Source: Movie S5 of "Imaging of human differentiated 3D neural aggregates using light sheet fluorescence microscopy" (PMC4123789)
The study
The authors build an open-source light sheet microscope and test it on 3D aggregates of human neural cells differentiated from progenitor or stem cells, both fixed and live (calcium imaging and live/dead assays).

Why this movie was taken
It is the treated sample of the live/dead assay; a separate movie shows the medium-only control. Aggregates sit in Hibernate medium inside an FEP tube, not tightly held, so they may shift. They are exposed to 1 mM tert-butyl hydroperoxide (tBHP), an oxidative stress inducer. Two dyes: NucView 488, a caspase-3 substrate (apoptosis), and MitoView 633, a mitochondrial dye dependent on membrane potential (viable cells). The caption gives NucView as green and MitoView as red; whether the displayed colours follow this is not certain, so describe colours as seen. Single panel, 16× objective, probably maximum intensity projections; a two-colour stack every 10 min for about 16 h. No clock or scale bar; exact tBHP addition time and progenitor line are not stated for this movie.

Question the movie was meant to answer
Do the caspase-3 and mitochondrial signals change during tBHP exposure, and if so when and where in the aggregates?

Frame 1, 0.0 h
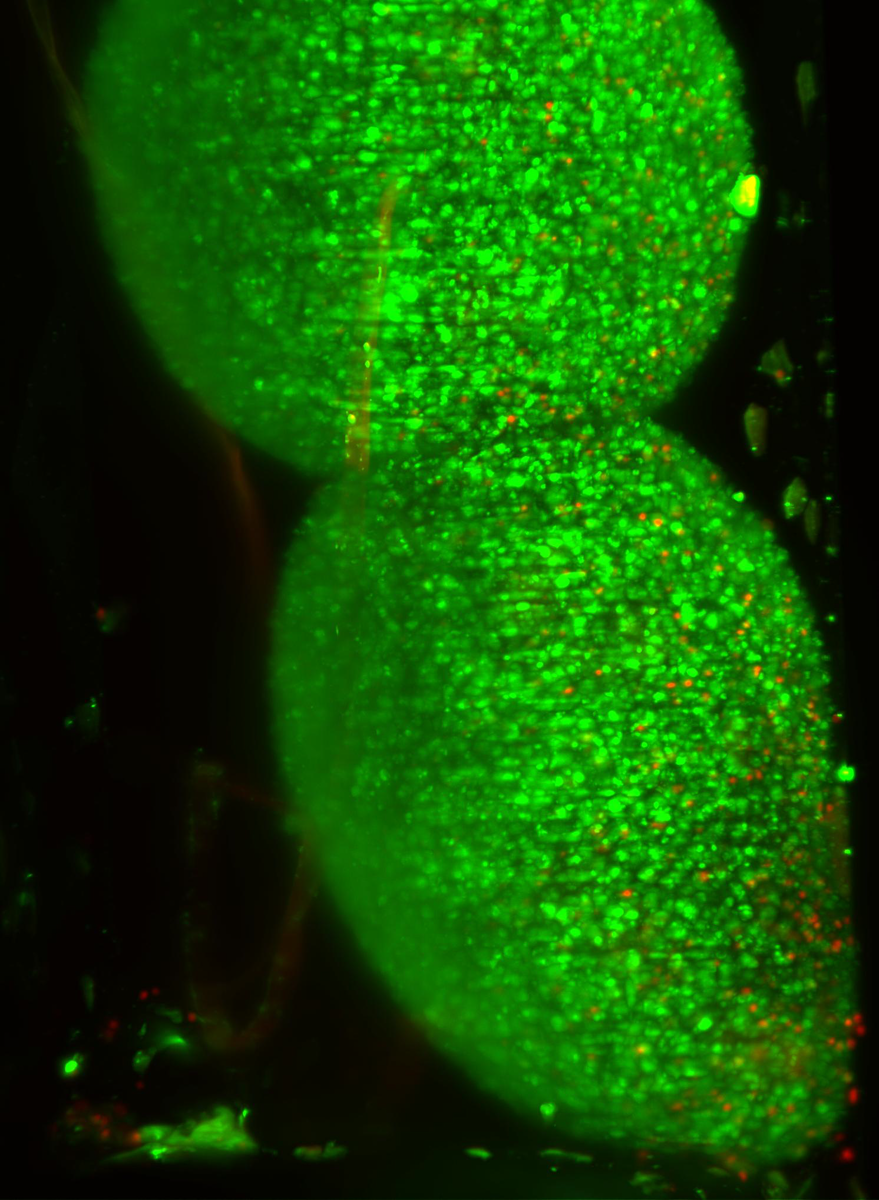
Two touching aggregates of human neural cells, each a dense ball of probably neurons, glia and remaining progenitors, are about to have their tolerance of oxidative stress tested. Healthy cells keep their mitochondria polarised, which draws in MitoView, and hold caspase-3 inactive, so NucView stays uncleaved and dark. tBHP enters cells, drains glutathione and oxidises lipids. In other cells this can collapse mitochondrial potential and release cytochrome c, activating caspase-3, which frees the NucView dye to bind nuclear DNA. At 1 mM, cells may instead die necrotically, losing potential with little caspase activity.

At this first time point the cells are tightly packed with smooth aggregate borders, so the tissue is structurally intact. Most resolved cells carry the green signal, while a scattered minority show small, compact red spots, more numerous near one flank of the lower aggregate and among loose material outside. The dim, blurred opposite side probably reflects light scattering, so it says little about viability there.

If the caption's colours hold, caspase-3 is already active in most cells and few retain polarised mitochondria. If they are swapped, most cells are viable with sparse apoptosis, which better suits an early, intact aggregate. This frame cannot decide, and prior tBHP exposure is unknown.

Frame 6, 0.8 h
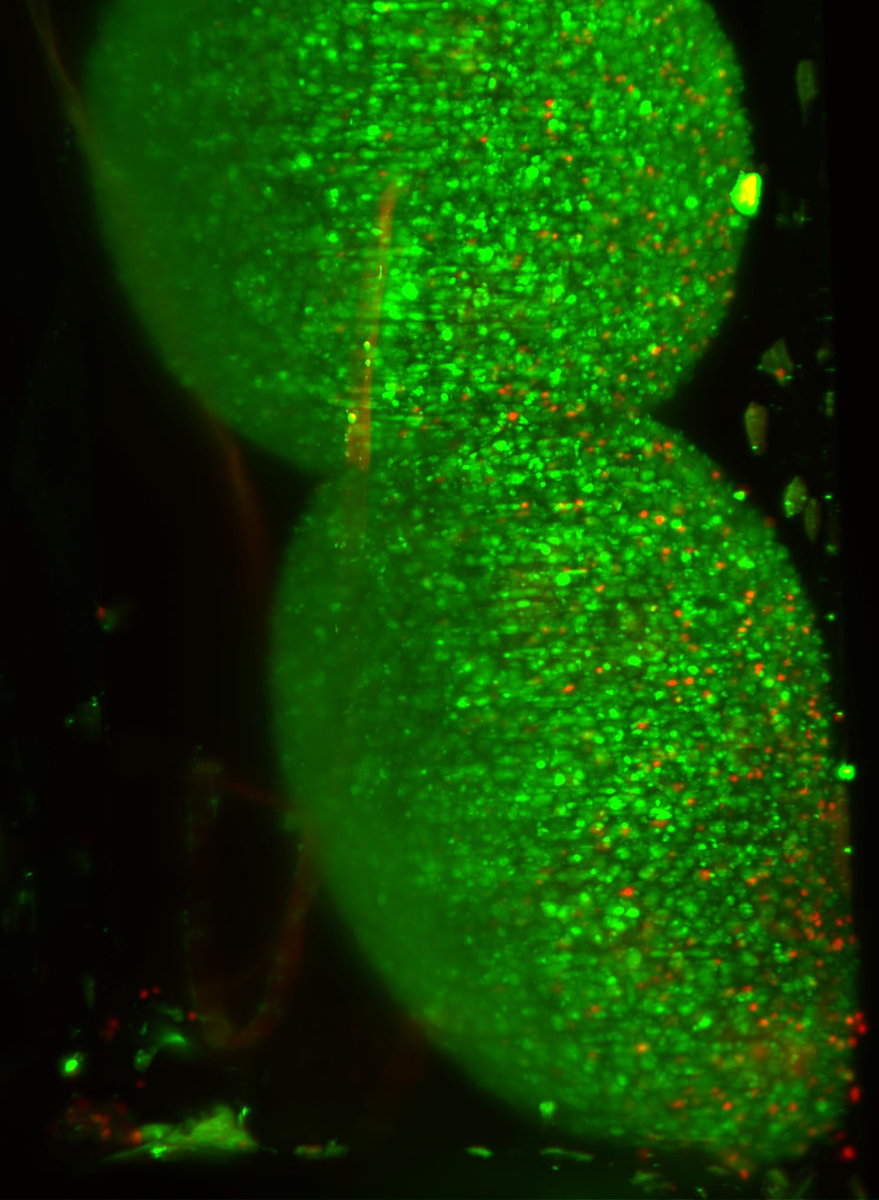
Cells throughout both aggregates are losing the green signal, by roughly 10 to 17% within the hour, while their packing and the smooth aggregate borders stay intact. The loss is progressive and widespread rather than a front moving inward, and most loose material outside keeps its green brightness, which argues against a simple drop in illumination. The compact red spots stay in the same cells, with no clear additions. They brighten modestly, but material outside the tissue reddens too, so the gain is probably largely optical.

This favours green being MitoView: oxidative damage is probably depolarising mitochondria, so they release the dye, while a minority of cells hold DNA-bound NucView. In this study's medium-only movie, green also fills cell bodies around darker centres while red marks compact round bodies, which fits the same assignment. Its green barely changes over the first few time points, so an oxidative cause is likelier here than simple bleaching, although that is a different aggregate with its own starting brightness. If the assignment is right, mitochondrial decline is outpacing caspase-3 activation, and the tissue has not begun to break apart.

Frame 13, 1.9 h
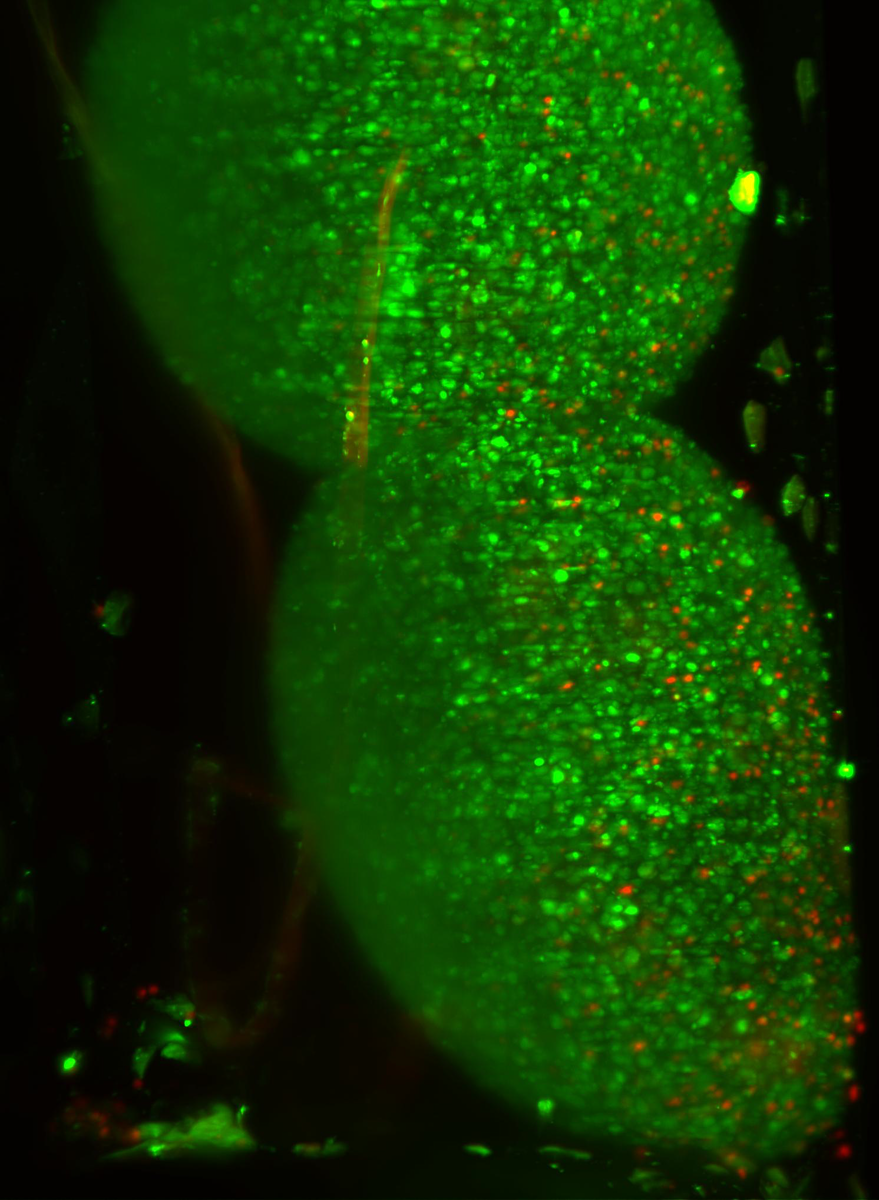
The neural cells continue to lose the green signal, but slowly and unevenly. The general haze and many moderately stained cells dim, while scattered rounded cells stay bright beside faded neighbours. If green is MitoView, as still seems likelier, cells probably differ in how long they can hold mitochondrial potential, perhaps because their glutathione reserves or cell types differ. Bleaching could add to a gradual loss like this, and nothing here separates the two.

The red spots show no matching surge. Most stay in the same cells, including those around the junction between the aggregates, and one at the lower aggregate's surface becomes more distinct. If red is cleaved NucView, this mostly stable population probably represents cells that had activated caspase-3 earlier, with little new apoptosis so far. Caspase activation may simply lag, or depolarising cells may be failing without it. Both aggregates keep their size and contact, so the signal loss is not explained by cells being shed.

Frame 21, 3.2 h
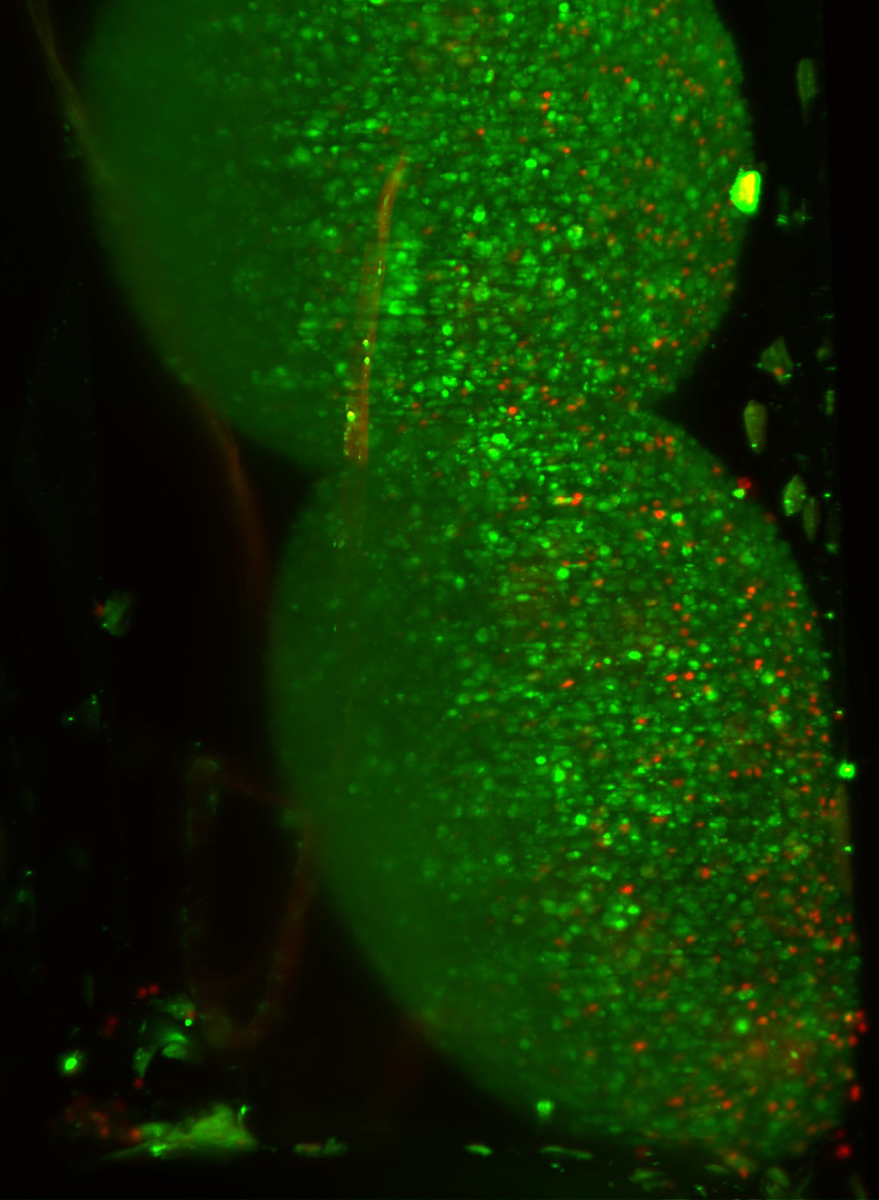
The neural cells keep losing the green signal without an abrupt collapse. The diffuse tissue signal and many weakly stained cells fade in both aggregates, to about 60% of the starting level, while scattered bright cells persist among them. If green is MitoView, mitochondrial potential is probably failing cell by cell, as each cell's antioxidant and ATP reserves run down, rather than through one synchronous opening of mitochondrial pores. The decline also has no clear surface-to-core order, although the poorly resolved flank could hide one. In this study's medium-only aggregate, green falls only about a tenth over a similar number of time points, so bleaching alone is an unlikely explanation.

The red population as a whole is unchanged: spot number and brightness stay level, so their greater prominence comes from the fading green around them. One cell or fragment at the lower aggregate's surface, near the junction, is a real exception and gradually brightens. If red is DNA-bound NucView, caspase-3 activation has scarcely spread, hours into the mitochondrial decline. Cell packing and aggregate contact persist, and cells have spread apart by at most about 1%, so dye loss still precedes any structural breakdown.

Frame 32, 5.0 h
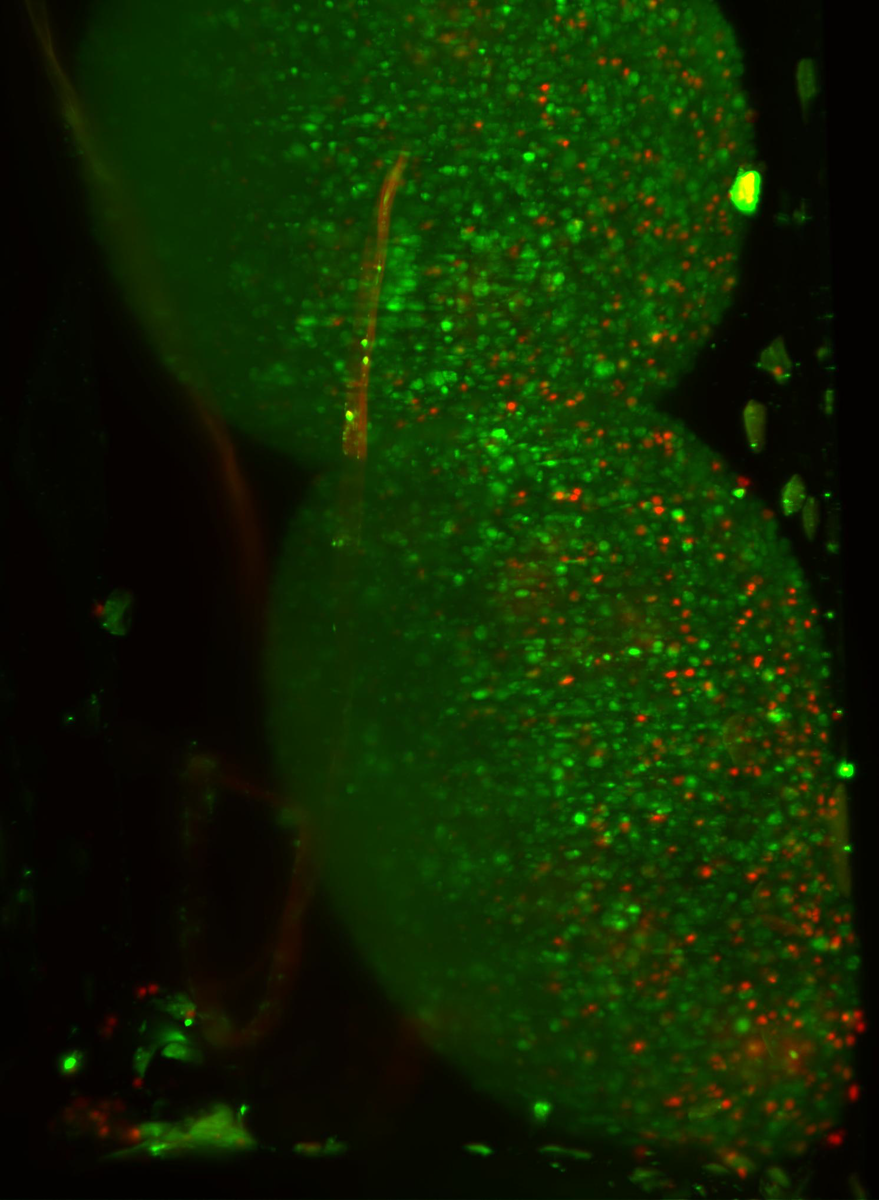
Some of the neural cells that had held their green signal are now losing it too. Within the lower aggregate, a cluster of bright rounded cells dims over these two hours, some by about a tenth and others by over a third, while a nearby cell stays bright. If green is MitoView, cells that had resisted so far are probably now exhausting the antioxidant and ATP reserves that sustain mitochondrial potential. Simple bleaching explains such unequal fates between neighbours less well, though it may still contribute to the general fading.

Red spots become a little clearer along the well-resolved flanks, but almost all sit in positions already marked. Much of the gain comes as a single jump near 3.5 h that the fibre and loose debris share, so it is largely optical. If red is NucView, only a handful of cells have newly activated caspase-3, and no apoptotic burst follows the mitochondrial decline so far.

Both aggregates are slowly expanding: cells have moved apart by roughly 1 to 2% since the start, while loose material outside stays within a few pixels. Energy-starved cells may be taking up water, though rotation could contribute. The borders remain smooth.

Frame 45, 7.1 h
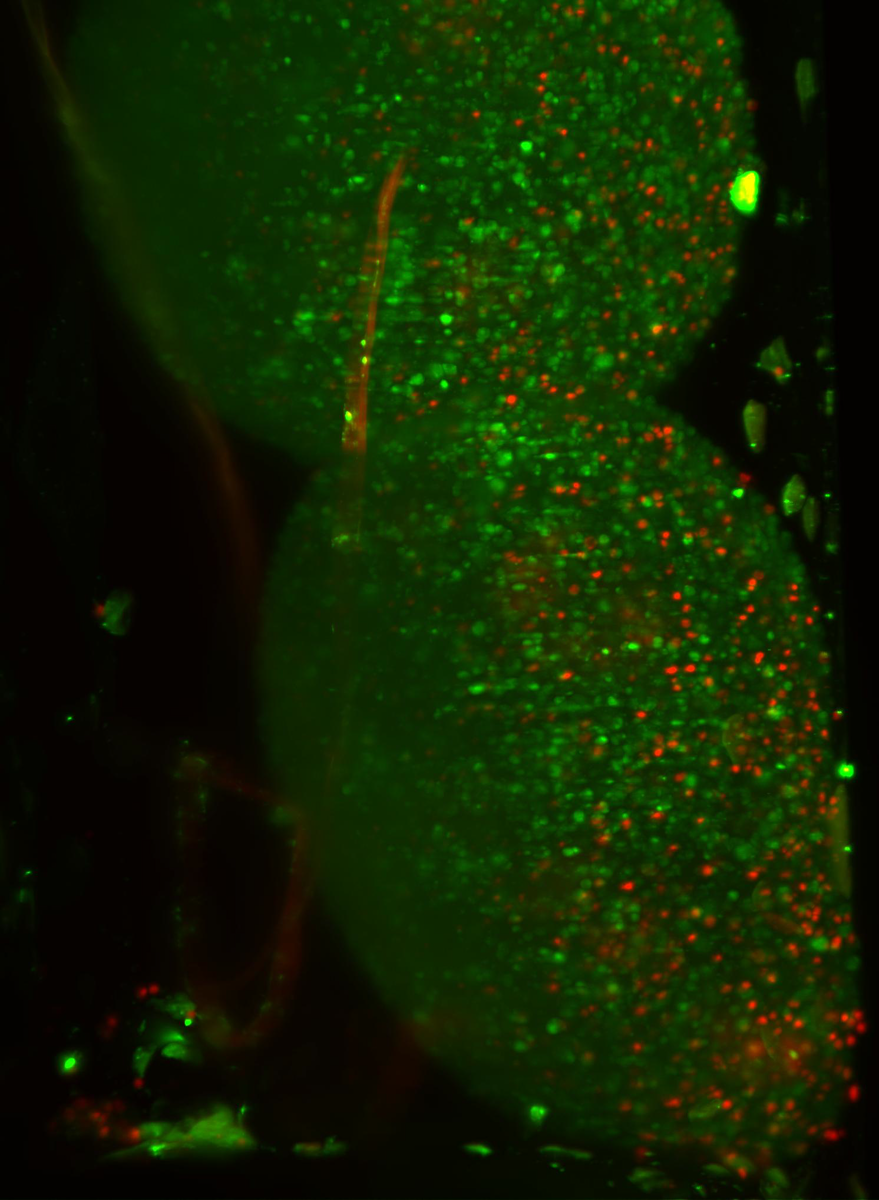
The balance is shifting further toward death, and some neural cells now seem to be joining the red population. Red spots brighten by about 15%, and about 20 appear at new positions on the well-resolved flanks, mostly in the lower aggregate, while loose material outside stays nearly constant, so a general rise in detection is unlikely. If red is NucView, caspase-3 is probably crossing its activation threshold cell by cell, hours after mitochondrial potential began to fall. Faint spots unmasked by fading green could still account for some apparent newcomers.

Bright rounded cells at the junction, and a large one just above it, lose green steadily, yet two small bright cells in the upper aggregate hold theirs, so tolerance still differs between neighbours. An orange cell near the notch, already carrying both signals at the start, brightens slightly in red and keeps its green. It may have active caspase while still partly polarised, although two cells overlapping in depth would look the same.

Both aggregates have now expanded by about 2 to 3% along and across their length since the start, so the tissue is probably swelling rather than only drifting. Packing holds and no cells visibly detach.

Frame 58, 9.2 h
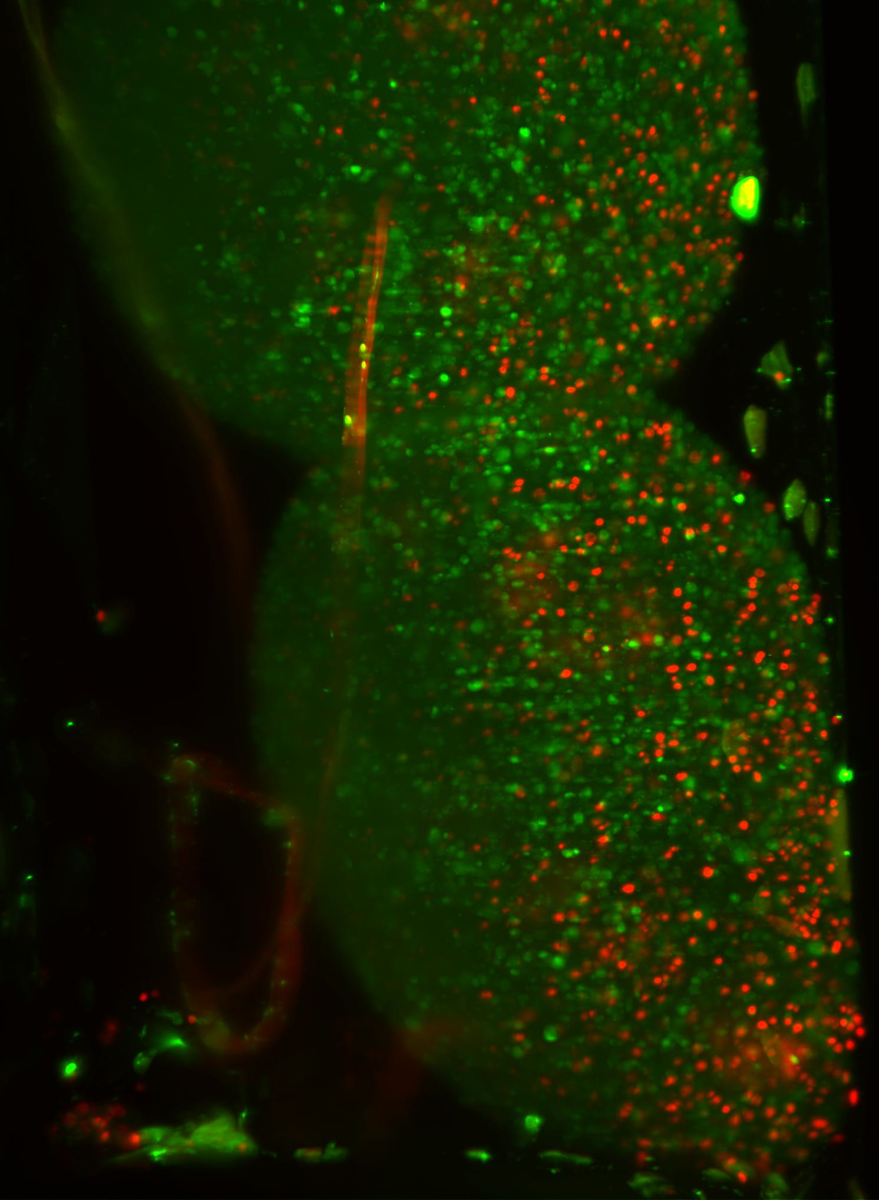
More cells are now joining the red population. Red changes little until about 8.2 h. Between then and 8.4 h all the red spots brighten at once, but the fibre, the blurred flank and loose debris jump by about a fifth too, so that step is mostly optical. Recruitment still quickens once this gain is allowed for: roughly 60 spots arise at previously unmarked positions in both aggregates, about three times the number in the preceding two hours. If red is NucView, more cells are probably crossing the caspase-3 threshold, several hours after green began to fall.

Green, by contrast, has nearly levelled off. Overall tissue signal hardly changes over these two hours, although some bright cells at the junction continue to dim and one small bright cell just above it persists. If green is MitoView, the most vulnerable cells have probably already depolarised, leaving a more tolerant remainder, though a slight gain in detection could hide further loss.

The aggregates swell further, now about 4 to 6% longer and 3 to 4% wider than at the start, while loose debris stays within a few pixels. Failing ion pumps may let injured cells take up water, the volume increase associated with necrosis; apoptotic cells typically shrink (PMC10576435). Loosened adhesion or rotation could contribute. The borders remain smooth, without obvious shedding.

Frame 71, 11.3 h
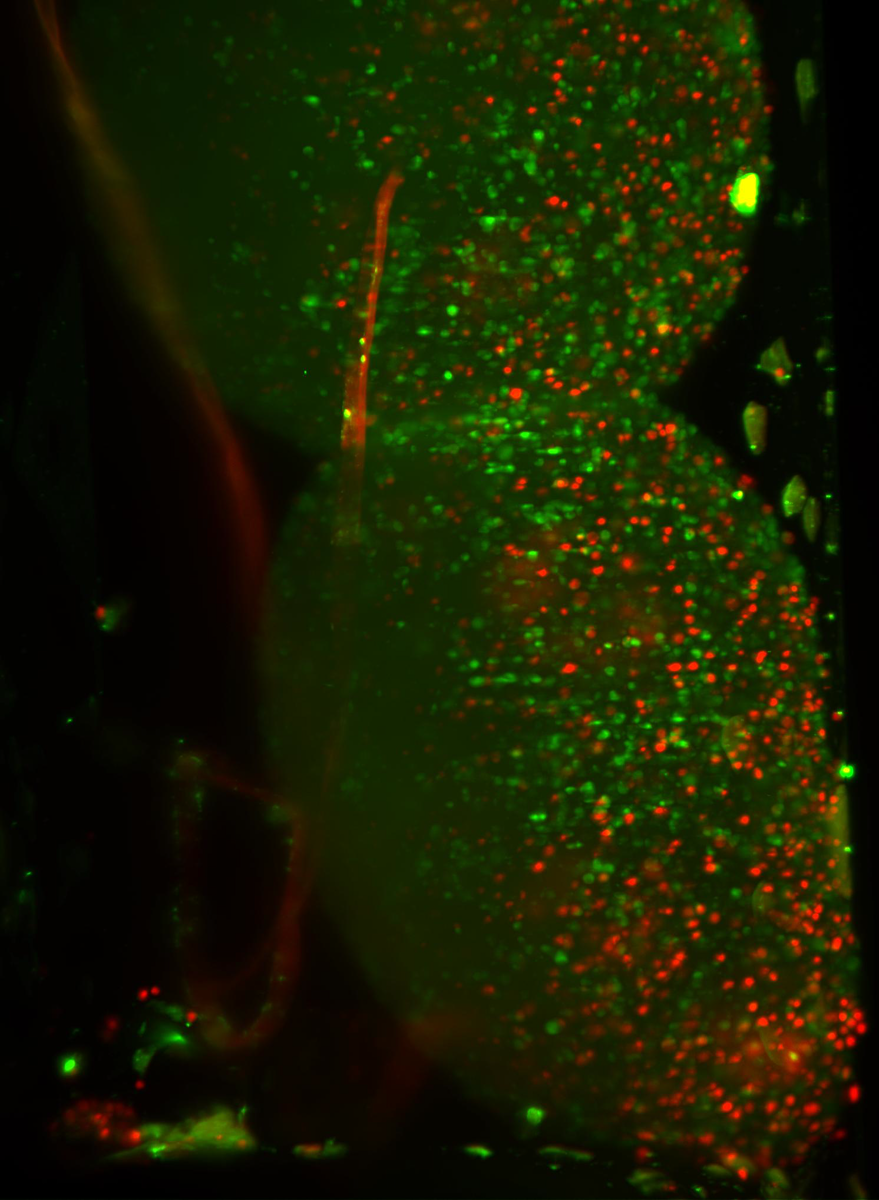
The upper aggregate slips against its neighbour, by roughly a cell diameter toward the junction and the well-resolved flank, within one ten-minute interval near 10 h. The upper part of the lower aggregate and the outside debris hardly move. At the same time green cells around the junction sharpen and brighten, dim green cells on the poorly resolved flanks fade from view, and the embedded fibre changes appearance. A real repolarisation beside mass depolarisation would be unlikely at that speed, so the tissue or the imaged depth or focus changed. Signals before and after this step cannot be compared quantitatively. It may be a sudden release between loosely held, swelling aggregates, or simple settling in the tube.

After the step, green resumes falling, by about a tenth by 11.3 h, although many cells at the junction keep a strong signal. If green is MitoView, a tolerant population persists there and is still slowly losing potential.

Red cells persist through the shift: about nine in ten of those seen just after it match a red cell seen just before. If red is NucView, caspase-positive cells are retained in the tissue, intermixed with green neighbours. Only about 20 new ones appear between 10.2 and 11.3 h. Neither aggregate visibly breaks apart.

